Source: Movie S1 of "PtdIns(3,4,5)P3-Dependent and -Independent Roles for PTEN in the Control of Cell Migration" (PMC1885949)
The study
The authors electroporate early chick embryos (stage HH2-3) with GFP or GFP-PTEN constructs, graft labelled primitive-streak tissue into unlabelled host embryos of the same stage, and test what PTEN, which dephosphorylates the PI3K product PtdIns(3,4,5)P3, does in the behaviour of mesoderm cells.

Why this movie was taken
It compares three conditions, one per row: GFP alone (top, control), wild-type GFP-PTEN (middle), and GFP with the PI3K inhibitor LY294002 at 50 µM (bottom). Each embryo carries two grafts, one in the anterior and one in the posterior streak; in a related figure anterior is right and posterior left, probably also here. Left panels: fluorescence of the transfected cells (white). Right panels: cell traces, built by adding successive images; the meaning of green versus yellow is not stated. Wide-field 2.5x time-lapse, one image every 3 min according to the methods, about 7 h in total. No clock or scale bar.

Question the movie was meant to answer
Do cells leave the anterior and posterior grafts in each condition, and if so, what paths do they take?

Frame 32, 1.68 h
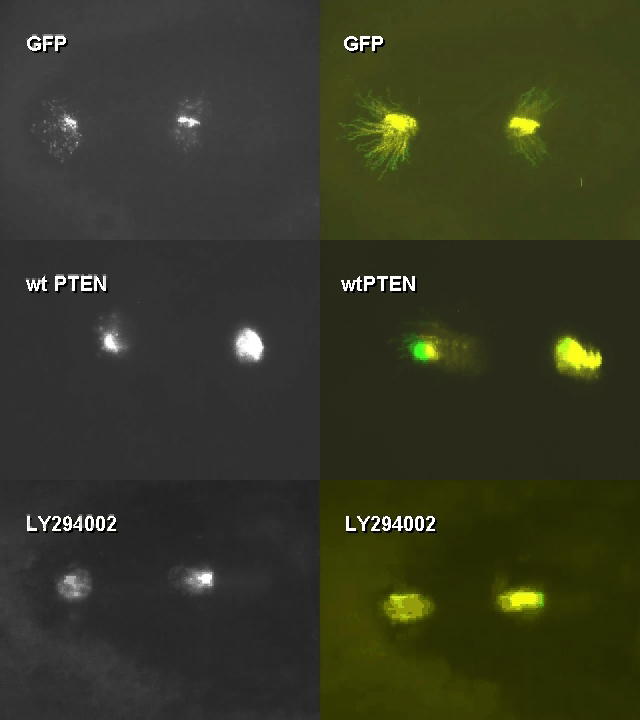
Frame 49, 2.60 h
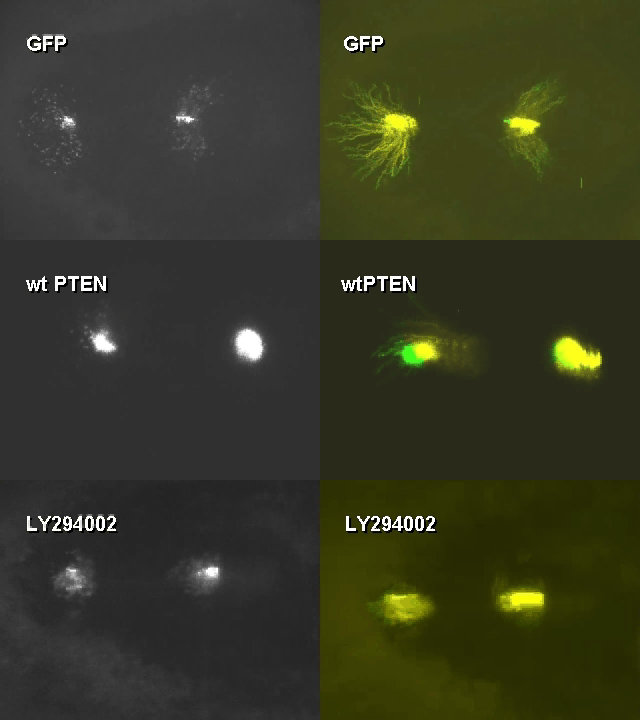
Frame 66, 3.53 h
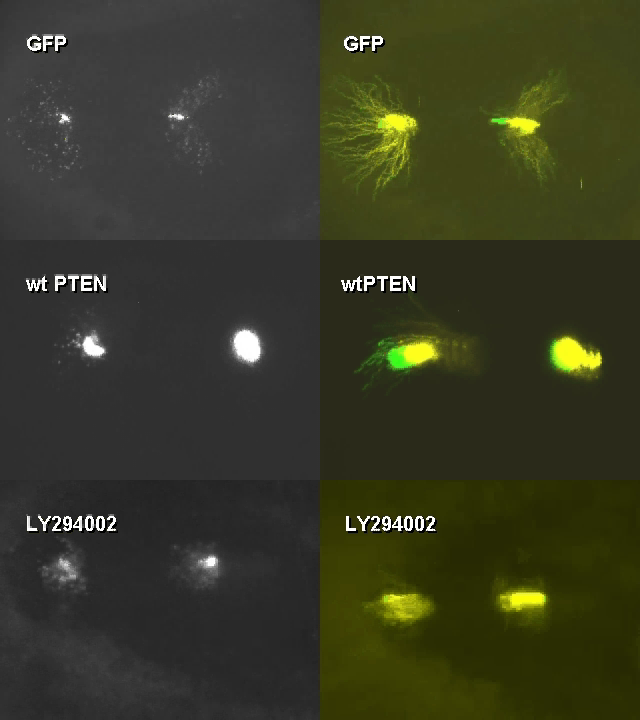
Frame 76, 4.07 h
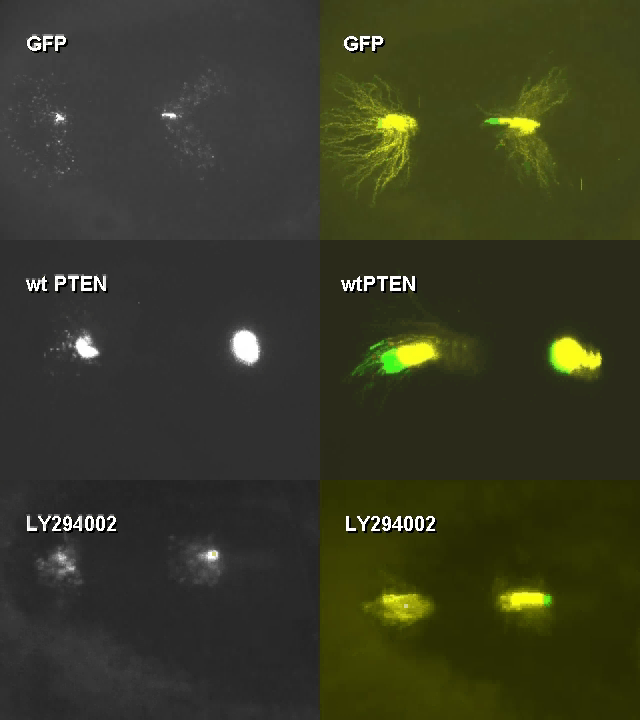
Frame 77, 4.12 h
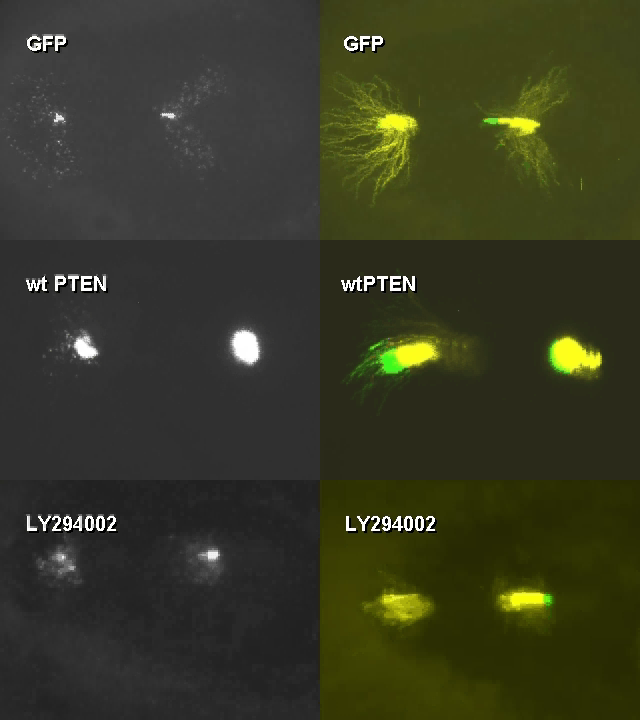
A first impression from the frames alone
The anterior PTEN graft fails to narrow along the axis, whereas the control and LY294002 cores both become small, axis-aligned remnants. Seen: the control and LY294002 anterior cores both shrink to narrow clusters elongated along the axis, although they move in opposite directions. The PTEN graft keeps its size and becomes a smooth oval that is wider across the axis than along it, tilted, and barely displaced. Inference: besides retaining cells, excess PTEN may stop the graft from joining axial convergence-extension, perhaps through strong cohesion or changed adhesion to host cells, and LY294002 does not reproduce this. Saturated signal may hide internal rearrangement, and cell loss alone could narrow the other cores.

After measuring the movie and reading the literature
PTEN graft stays large because cells stay
In this movie (one embryo per condition) the PTEN-overexpressing graft stays a compact oval while the control and inhibitor grafts shrink to small remnants, but most of that shrinking goes with cells leaving, the PTEN graft is overexposed, and the paper already reports that such grafts stay compacted and poorly integrated.

What cannot be tested comes first: the PTEN graft is saturated, so cell rearrangement inside it is invisible; there is one embryo per condition and no other movie. The proposed mechanism, exclusion from axial convergence-extension, is therefore untested here.

The contrast in size is real. From first to last frame the control core falls from 172 to 42 px and the LY core from 284 to 35, while the PTEN core grows from 377 to 784. In frames 32-130 the control and LY cores are longer than wide in 99 of 99 frames and PTEN is wider than long in 99 of 99. The LY elongation is weak (above 1.5 in only 34 frames), and PTEN departs from round by 10-20%. 'Barely displaced' holds only in a drifting frame; the distance between the two grafts grows in both PTEN and LY.

The shape contrast is unsafe. Saturated PTEN pixels rise from 132 to 630; at frame 1 the brighter PTEN core was elongated along the axis, 22 x 16 px, and the control was too. Extra gain makes the control core round or transverse. Retained size survives this test; aspect ratio does not.

The narrowing is mostly shrinkage. After frame 32 length and width both fall in control and LY, whereas extension should lengthen the core. Detached cells appear around both shrinking grafts (up to 37 GFP and 15 LY spots) and none around the PTEN graft, in a row where the same detector finds up to 49 posterior spots. One result goes against me: before frame 32 the control lengthens 18% and narrows 30% with only one detached spot counted beyond 28 px, so a brief axial stretch is possible.

The stills, judged by eye, give mixed evidence. Two further wild-type PTEN grafts are compact and slightly transverse (Figs 1I', S1B'f). But a GFP core is transverse too (S1A'f), G129E grafts with the same exit block lie along the axis in Figs 3C and 1K' though round in Fig 2, and a PTEN graft regresses straight along the midline.

Cohesion and poor integration are the paper's own result: such cells were highly adhesive, stayed compacted and kept E-cadherin and beta-catenin, with EMT blocked in 8 of 9 wild-type experiments. It also states that PI3K inhibitors do not block exit. A later chick study again finds PTEN-overexpressing cells accumulating in the streak.

The finding restates the reported EMT block, with its geometry exaggerated by overexposure.

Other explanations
1. PTEN blocks axial convergence-extension separately from cell exit. For: PTEN wider than long in 99/99 late frames; early control narrowing with lengthening before detached cells are counted. Against: after f32 both dimensions fall in 2/2 other grafts; LY never shows sustained lengthening; a PTEN graft still regresses straight along the midline (S1B't, legend 'the streak itself continues to regress'); exit-blocked G129E grafts lie along the axis in Figs 3C and 1K'; a GFP core is transverse (S1A'f). Needed test (unsaturated sparse-nuclear tracking) cannot be run. About 10%.
2. Display artefact as the whole story. For: saturation rises almost fivefold; gain alone rounds the control core. Against: outline at a fixed level 618 to 867 px, larger than the over-gained late control remnant, and no detached spots in the PTEN row. It can explain aspect ratio and smoothness, not retained size. About 7%.
3. Graft size or cut: the PTEN graft was larger at f1 (618 vs 244 px at a fixed level), one embryo each. Does not explain lack of shrinkage. About 3%.

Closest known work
Nearest: PMC1885949 (source, opened). Same phenomenon: PTEN grafts stay compact and poorly integrated through blocked EMT. Left as new: only a shape measurement in one saturated embryo, which does not support a separate claim.
PMC3683161 (opened passages; chick): wild-type PTEN-GFP cells accumulate in the streak, citing Leslie 2007; no graft shape.
PMC3394114 (opened passages; review): membrane-targeted PTEN completely inhibits EMT, possibly through beta-catenin; no narrowing.
PMC3073981 (opened passages; zebrafish): ptenb knockdown impairs convergent extension, LY294002 rescues convergence; loss rather than excess, PI3K-dependent.
PMC11519809 (opened passages; chick): resident cells of the anterior streak stay cohesive during retraction, which fits the control remnant; passages read do not concern PTEN.
PMC3071786 (opened passages; chick): LY294002 changes streak gene expression; no graft shape.

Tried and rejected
First LY measurement cut off the core at y=545 and gave false low values for late frames; redone, as was the LY f130 crop of a check (edge padding). Aspect ratio as a comparison between rows: rejected after the gain test. Raw-frame displacement: rejected because hosts drift (LY core y 610 to 525) and the posterior graft moves. My earlier statement that no cells are shed from the PTEN graft was unmeasured; now counted. Figure shapes judged by eye, as figure files are not in the sandbox.

